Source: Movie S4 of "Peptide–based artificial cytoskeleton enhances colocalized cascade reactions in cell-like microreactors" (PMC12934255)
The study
The authors make cell-free, water-in-oil droplets as simple protocells. A short peptide, FFM (phenylalanine-phenylalanine-methionine), is used to form fibres inside them as an artificial cytoskeleton when the pH is raised. They test what this network does to a two-enzyme reaction inside the droplets.

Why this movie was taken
It compares droplets without fibres (left panel) and with fibres (right panel), at 83.3 mM glucose as labelled in the frames. Droplets are made by microfluidics in fluorinated oil with surfactant; enzymes and substrates are mixed on the chip just before the droplets form. Glucose oxidase uses glucose and oxygen to make hydrogen peroxide; horseradish peroxidase uses the peroxide to turn Amplex Red into fluorescent resorufin. Fluorescence microscopy; the yellow signal is taken to be resorufin, though the caption does not state the colour code. The caption does not say that the fibres are labelled. One frame every 3 min, from minute 5 to minute 44. No scale bar or clock is visible in the first and last frames.

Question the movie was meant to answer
How does fluorescence in the droplets change over time, and does it differ between droplets with and without fibres?

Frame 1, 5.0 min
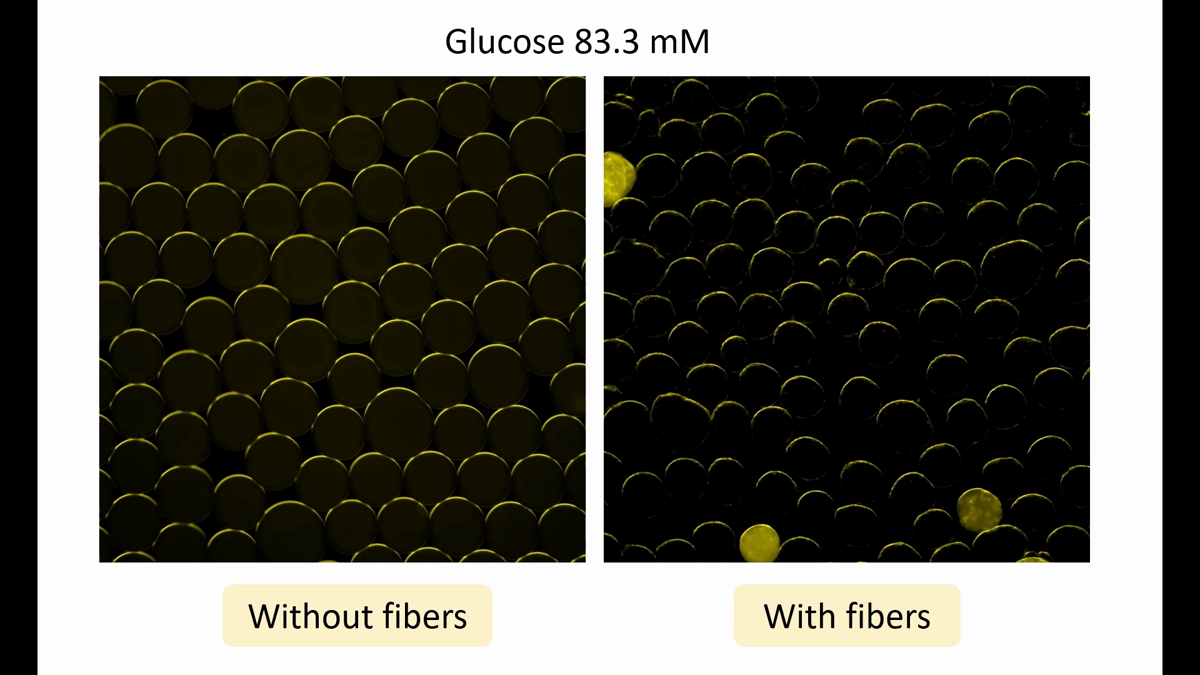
Each droplet is a cell-free protocell, a water compartment bounded by surfactant and surrounded by fluorinated oil, that carries a two-step enzyme relay. Glucose oxidase passes electrons from glucose to oxygen and releases hydrogen peroxide, which horseradish peroxidase uses to oxidise Amplex Red to resorufin. At 83.3 mM, glucose probably far exceeds the dissolved oxygen, so oxygen resupply, which fluorinated oils generally support well, may matter more than sugar. The comparison asks whether an FFM network alters this relay: fibres could slow diffusion or bind and inactivate enzymes, or bring the two enzymes together and speed peroxide transfer.

At 5 min, fibre-free droplets already hold a little signal, faint and even inside each droplet, as expected for well-mixed early resorufin, though without an earlier frame it could include background. A group near one corner is less than half as bright as those at the centre, probably because illumination falls off there. Most fibre-containing droplets remain dark inside apart from sparse specks, possibly peptide aggregates, so they have accumulated little detectable product, assuming matched display settings. Three are exceptions, already bright, two of them mottled; these probably received a different enzyme, substrate or peptide load. The one-sided bright rims occur in both populations and may be refraction at the oil interface, so they do not establish reaction at the membrane-like surface.

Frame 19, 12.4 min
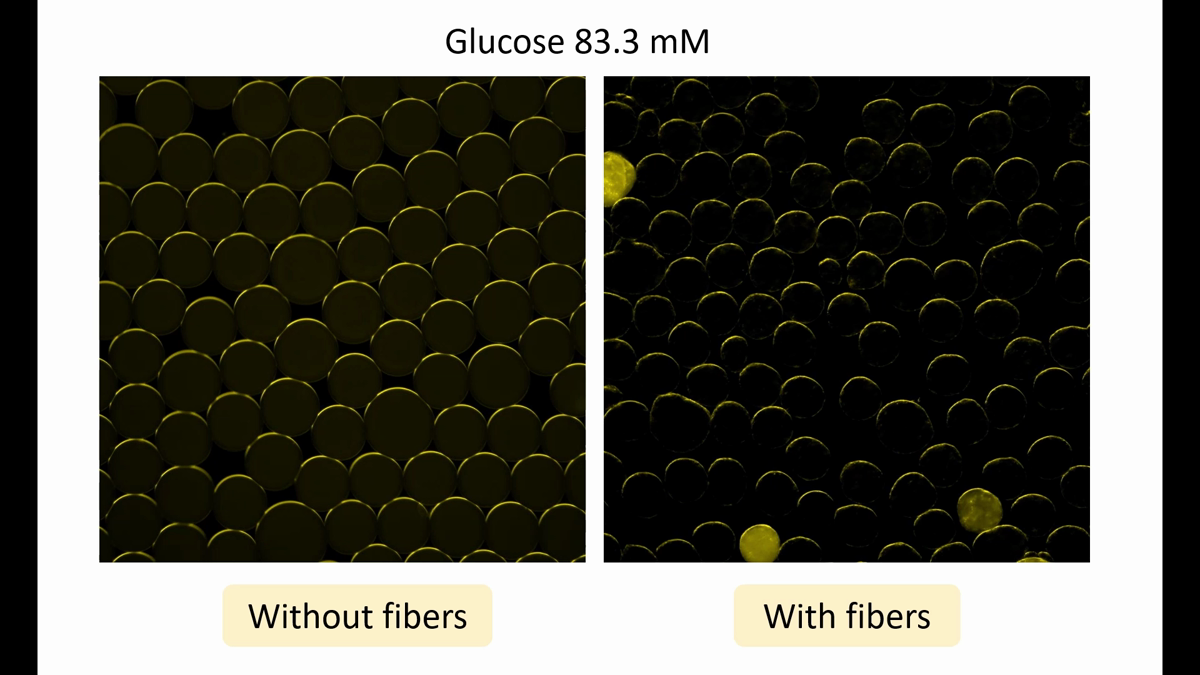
The relay has added very little detectable resorufin, in either population. The opening image is held for most of this stretch and only one new image appears, at its end, so it probably records about 3 min of reaction rather than seven. Fibre-free droplets stay in place, faint and even inside. The dimmer group near one corner brightens by about half, yet droplets at the centre do not change at all, so a shift in illumination or display fits better than general product build-up.

Most fibre-containing droplets still look dark, but a few now show faint, patchy interior signal. This may be early resorufin held in or near fibres or aggregates, rather than spread through the water. The three bright exceptions do not gain and are about 5–13% dimmer, so they have probably exhausted a substrate or hold signal that is not ongoing product. Their immediate neighbours stay dark, giving no sign of dye leaking through the oil. So far, no fibre-driven acceleration is visible.

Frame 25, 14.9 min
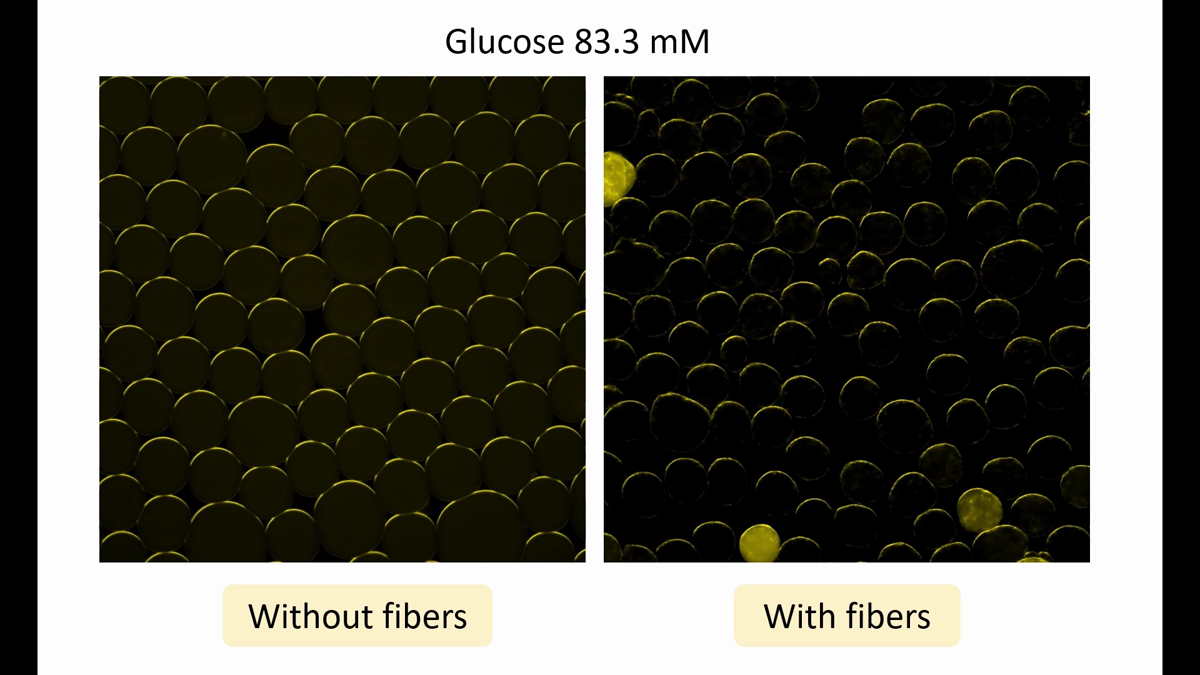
The fibre-containing droplets are beginning to accumulate detectable product, but unevenly. Several that were dark inside now show faint, patchy signal, most clearly ones beside a bright exception and one near the opposite end of the same edge, while a few already patchy droplets strengthen slightly. The texture again suggests resorufin associated with fibres or aggregates, although the fibres' own signal cannot be excluded. Different enzyme or peptide loads could explain the staggered onset.

Resorufin can leak through surfactant-laden oil: with a common PEG-based fluorosurfactant, about half passed into empty droplets in 30 min [PMC6778136]. Some droplets around one bright exception have gained signal, as leakage would predict. However, distant droplets also brighten and neighbours of the other bright droplets stay dark, so local production remains plausible.

The fibre-free droplets remain evenly faint, with no clear rise. Their packing changes abruptly, probably by flow in the oil or a shift of field, so individual droplets can no longer be followed and only the population level can be compared.

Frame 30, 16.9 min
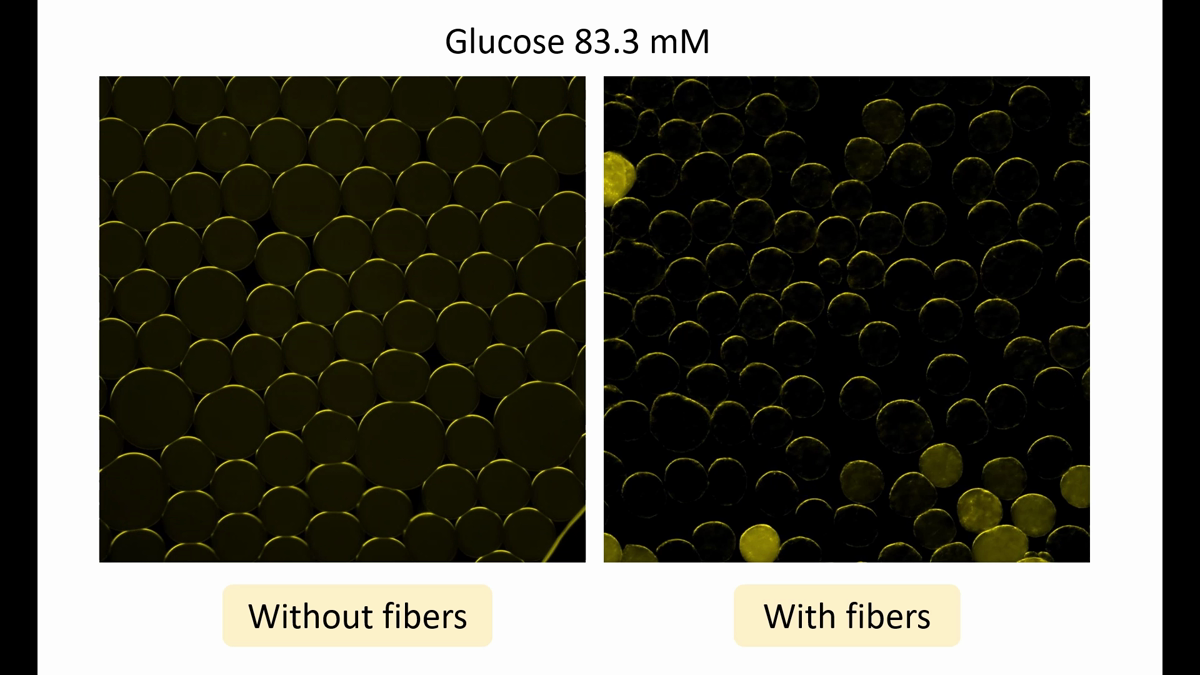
A cluster of fibre-containing droplets now gains signal rapidly. Around the bright exception near one corner, about half a dozen droplets that were dark or faintly patchy have brightened at least five-fold between two sampled images, probably about 3 min apart, and some now exceed any fibre-free droplet. Two droplets at the neighbouring corner, far along the same edge, light up just as strongly, and a smaller pair on the opposite side strengthens weakly. Fast product build-up in droplets with fibres therefore starts from more than one focus, although most still look dark.

In the brightest newcomers, signal fills the interior almost evenly, so the earlier idea of resorufin held in patches of fibre fits them less well; the dye is probably dissolved, or spread through a network too fine to resolve. Clustering could mean that resorufin or peroxide passes between neighbours, or that they share a similar load or oxygen supply. All three original bright droplets are about 5–7% dimmer, as leakage or bleaching would predict, but dark neighbours beside two of them argue against leakage alone.

Fibre-free droplets are reshuffled again and show no clear rise. The edge of a dark, droplet-free pocket, probably air, appears at one corner of their field, so it may be what is pushing them.

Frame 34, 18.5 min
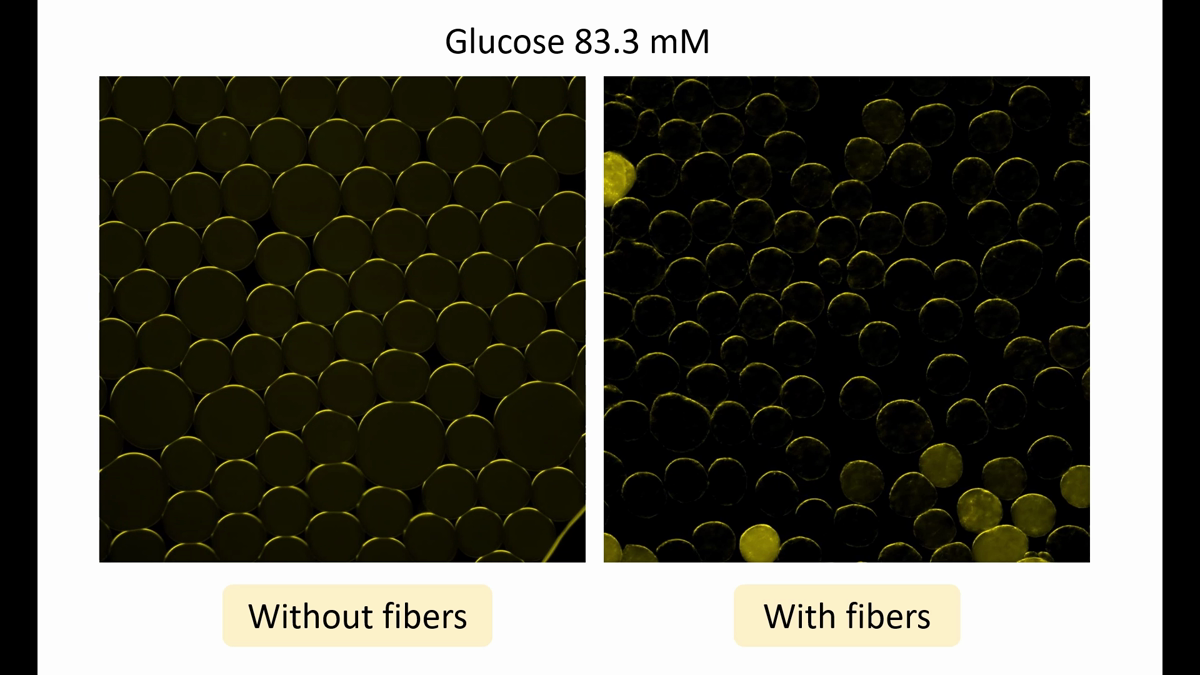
Neither population visibly changes over this interval, and that says little about the enzymes. Even the fibre-free droplets, which reshuffled between earlier notes, keep exactly the same packing, and the bright fibre-containing cluster keeps its brightness and texture. With one image recorded every 3 min, this is most likely a single acquisition held on screen, so it should not be read as the relay stalling or running out of substrate.

The true speed of the last brightening and the order in which neighbouring droplets lit up stay unresolved between images. The contrast itself stands: a minority of fibre-containing droplets hold strong signal while most stay dark, and fibre-free droplets remain uniformly faint. Whether the bright cluster spreads to its neighbours, as exchange through the oil would predict, must wait for the next new image.

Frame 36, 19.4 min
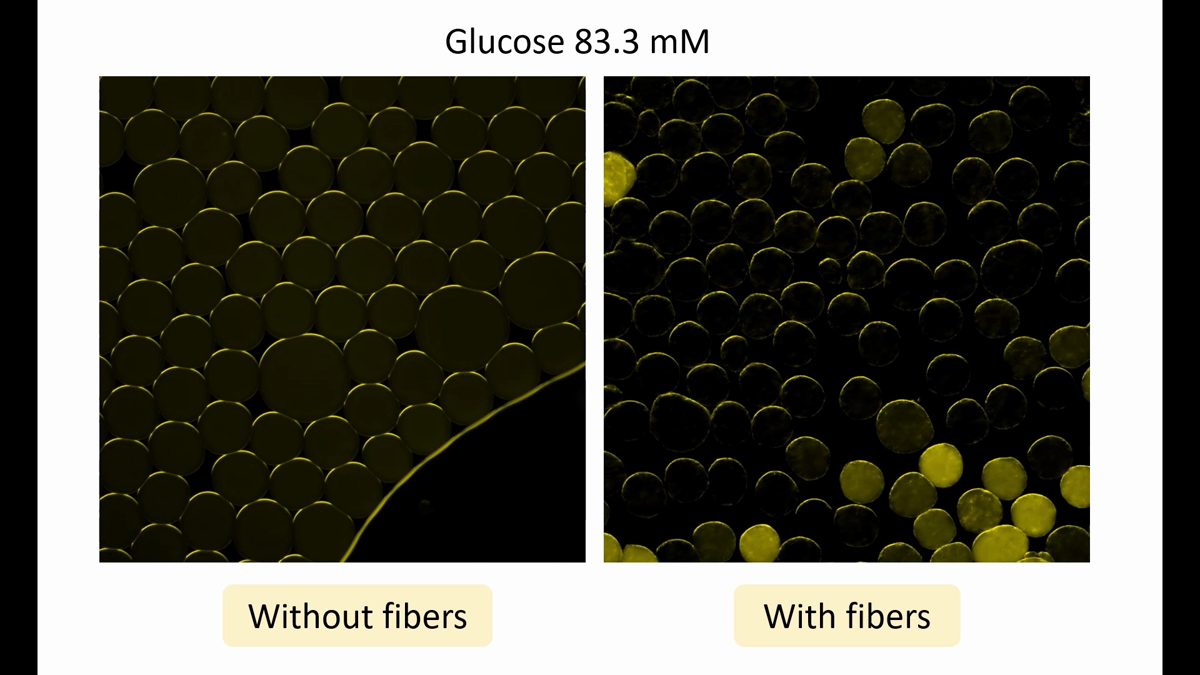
Resorufin is building up fast in the fibre-containing cluster, and more droplets are joining at its edge. Members that were moderate are now strongly and almost evenly bright, while a large droplet beside the brightest one, and others just outside, rise from near-dark to weak signal. This graded edge is what exchange of resorufin or peroxide through the oil would predict, although a local oxygen gradient or staggered onset could look similar. The distant pair also brightens, with a weak third neighbour, so there is more than one focus.

The mottled droplet that was bright from the start barely changes, and looks dim only because its neighbours have overtaken it. It is therefore not visibly feeding them its dye, and its own Amplex Red or enzyme activity is probably spent. Also against simple leakage, the bright droplet at the opposite edge still has a dark neighbour.

Among the fibre-free droplets, the dark pocket, probably air, has grown to cover about an eighth of the field and pushes the droplets aside. They remain uniformly faint, even along its rim.

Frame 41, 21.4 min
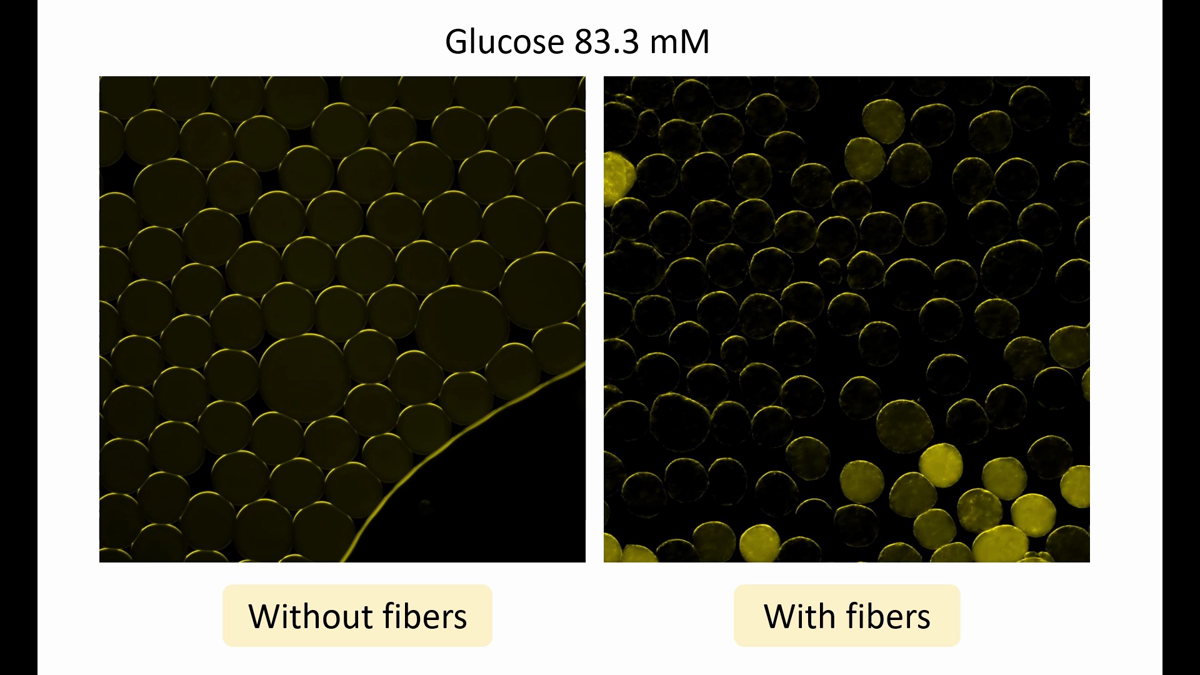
Neither droplet population visibly changes over this interval. The fibre-containing cluster keeps the same bright members and dim edge, the distant pair stays moderate beside its weak neighbour, and even the fibre-free droplets beside the dark pocket hold their exact positions. This is probably the same acquisition still on screen, so it does not show that resorufin production has paused or that dye has stopped passing between droplets.

The last note's "fast" build-up therefore rests on a single step between sampled images, which gives neither a detailed rate nor the order in which neighbours changed. At this sampled moment, strong product signal is confined to a minority of fibre-containing droplets, while fibre-free droplets are uniformly faint. That difference is as much in droplet-to-droplet variability as in yield, so uneven enzyme, substrate or peptide loading remains a plausible cause alongside any effect of the fibres.

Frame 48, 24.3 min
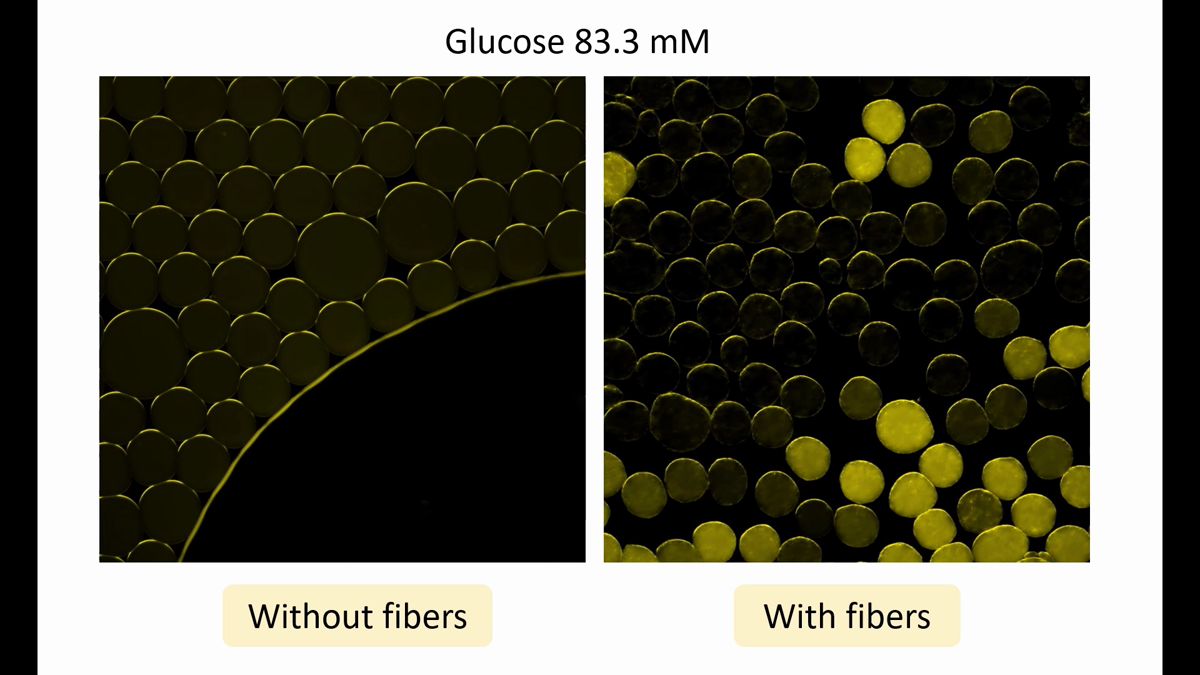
Resorufin build-up is now spreading through the fibre-containing population. The cluster and the distant pair's two leaders strengthen first. The large droplet beside the cluster and the pair's weak third neighbour then become strongly bright, and faint signal appears in several droplets farther out. This sequence supports neighbour influence through the oil, by dye, peroxide or shared oxygen conditions.

Passive dye leakage alone fits poorly: the large droplet ends at least as bright as its neighbours, while they show no matching loss. Local synthesis is more likely, perhaps with resorufin binding to fibres. A droplet among bright ones near the edge also stays dark, so loading or enzyme activity probably still matters.

The cluster's early bright members have levelled off while the distant pair shines brighter, so a display limit is unlikely to explain their plateau. Amplex Red depletion, or loss balancing production, could. The mottled droplet stays dimmer than its neighbours.

Among the fibre-free droplets, the dark pocket advances until it fills about a third of the field. If it is air, droplets along its rim should be well supplied with oxygen, yet they are at most slightly brighter than the rest. Lack of oxygen is therefore unlikely to be what keeps the fibre-free relay faint, though the pocket's content is a guess.

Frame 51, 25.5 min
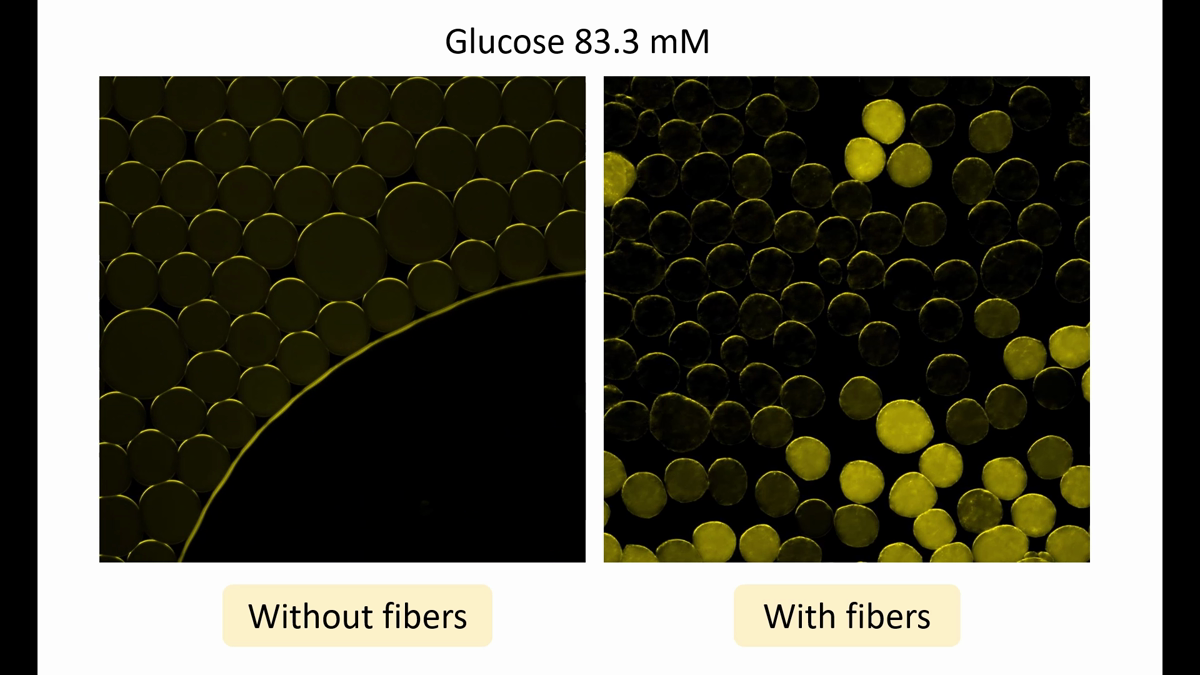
Neither population changes visibly over this interval: bright, intermediate and dark fibre-containing droplets all keep their signal, and the fibre-free droplets hold their packing. This is probably one acquisition still on screen, so it does not show that resorufin production has paused. The last note's "levelled off" for the early bright members likewise rests on very few sampled images and should be treated as provisional.

The held image does help weigh causes. Oxygen entering from the oil should supply small droplets faster per volume, yet the large droplet beside the cluster is among the brightest while other large fibre-containing droplets stay nearly dark, and large and small fibre-free droplets look equally faint. Droplet size therefore does not explain who lights up. Intermediate droplets fringe the cluster, as exchange between neighbours would predict, but the mottled bright droplet at the opposite edge still has dark neighbours, so uneven loading or enzyme activity probably contributes too.

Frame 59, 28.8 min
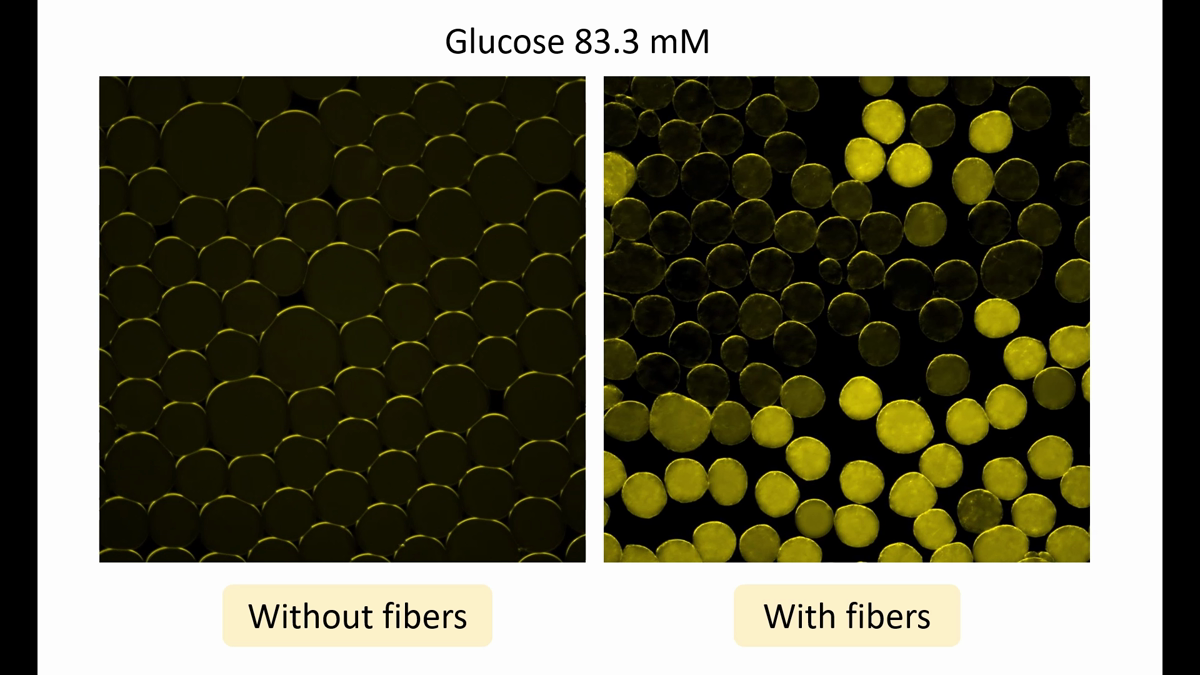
Resorufin build-up keeps spreading from the cluster as a graded front. Droplets that were intermediate reach strong signal first. Nearly dark ones next to them, including a large droplet, first turn faint and then moderate, and farther droplets only begin to brighten. Around the distant pair, the third member catches up and others nearby follow. Each droplet thus seems to wait, rise steeply and slow at its own level, while the earliest members barely change. The distant trio levels off well above most of the early cluster, so the limit is not the same everywhere. Amplex Red depletion could end each rise if loads or illumination differ, and passive sharing of dye fits less well.

Dark droplets among bright ones have now lit up, so their darkness meant delay rather than missing enzyme. Peroxide or another small molecule crossing the oil could set that delay, but neighbours of the bright droplet at the opposite edge still lag.

Among the fibre-free droplets, the dark pocket has left the field and droplets fill it again, closely packed and still evenly faint. Resorufin fluoresces less in acid, so a pH difference, perhaps from gluconic acid or fibre preparation, could exaggerate the contrast.

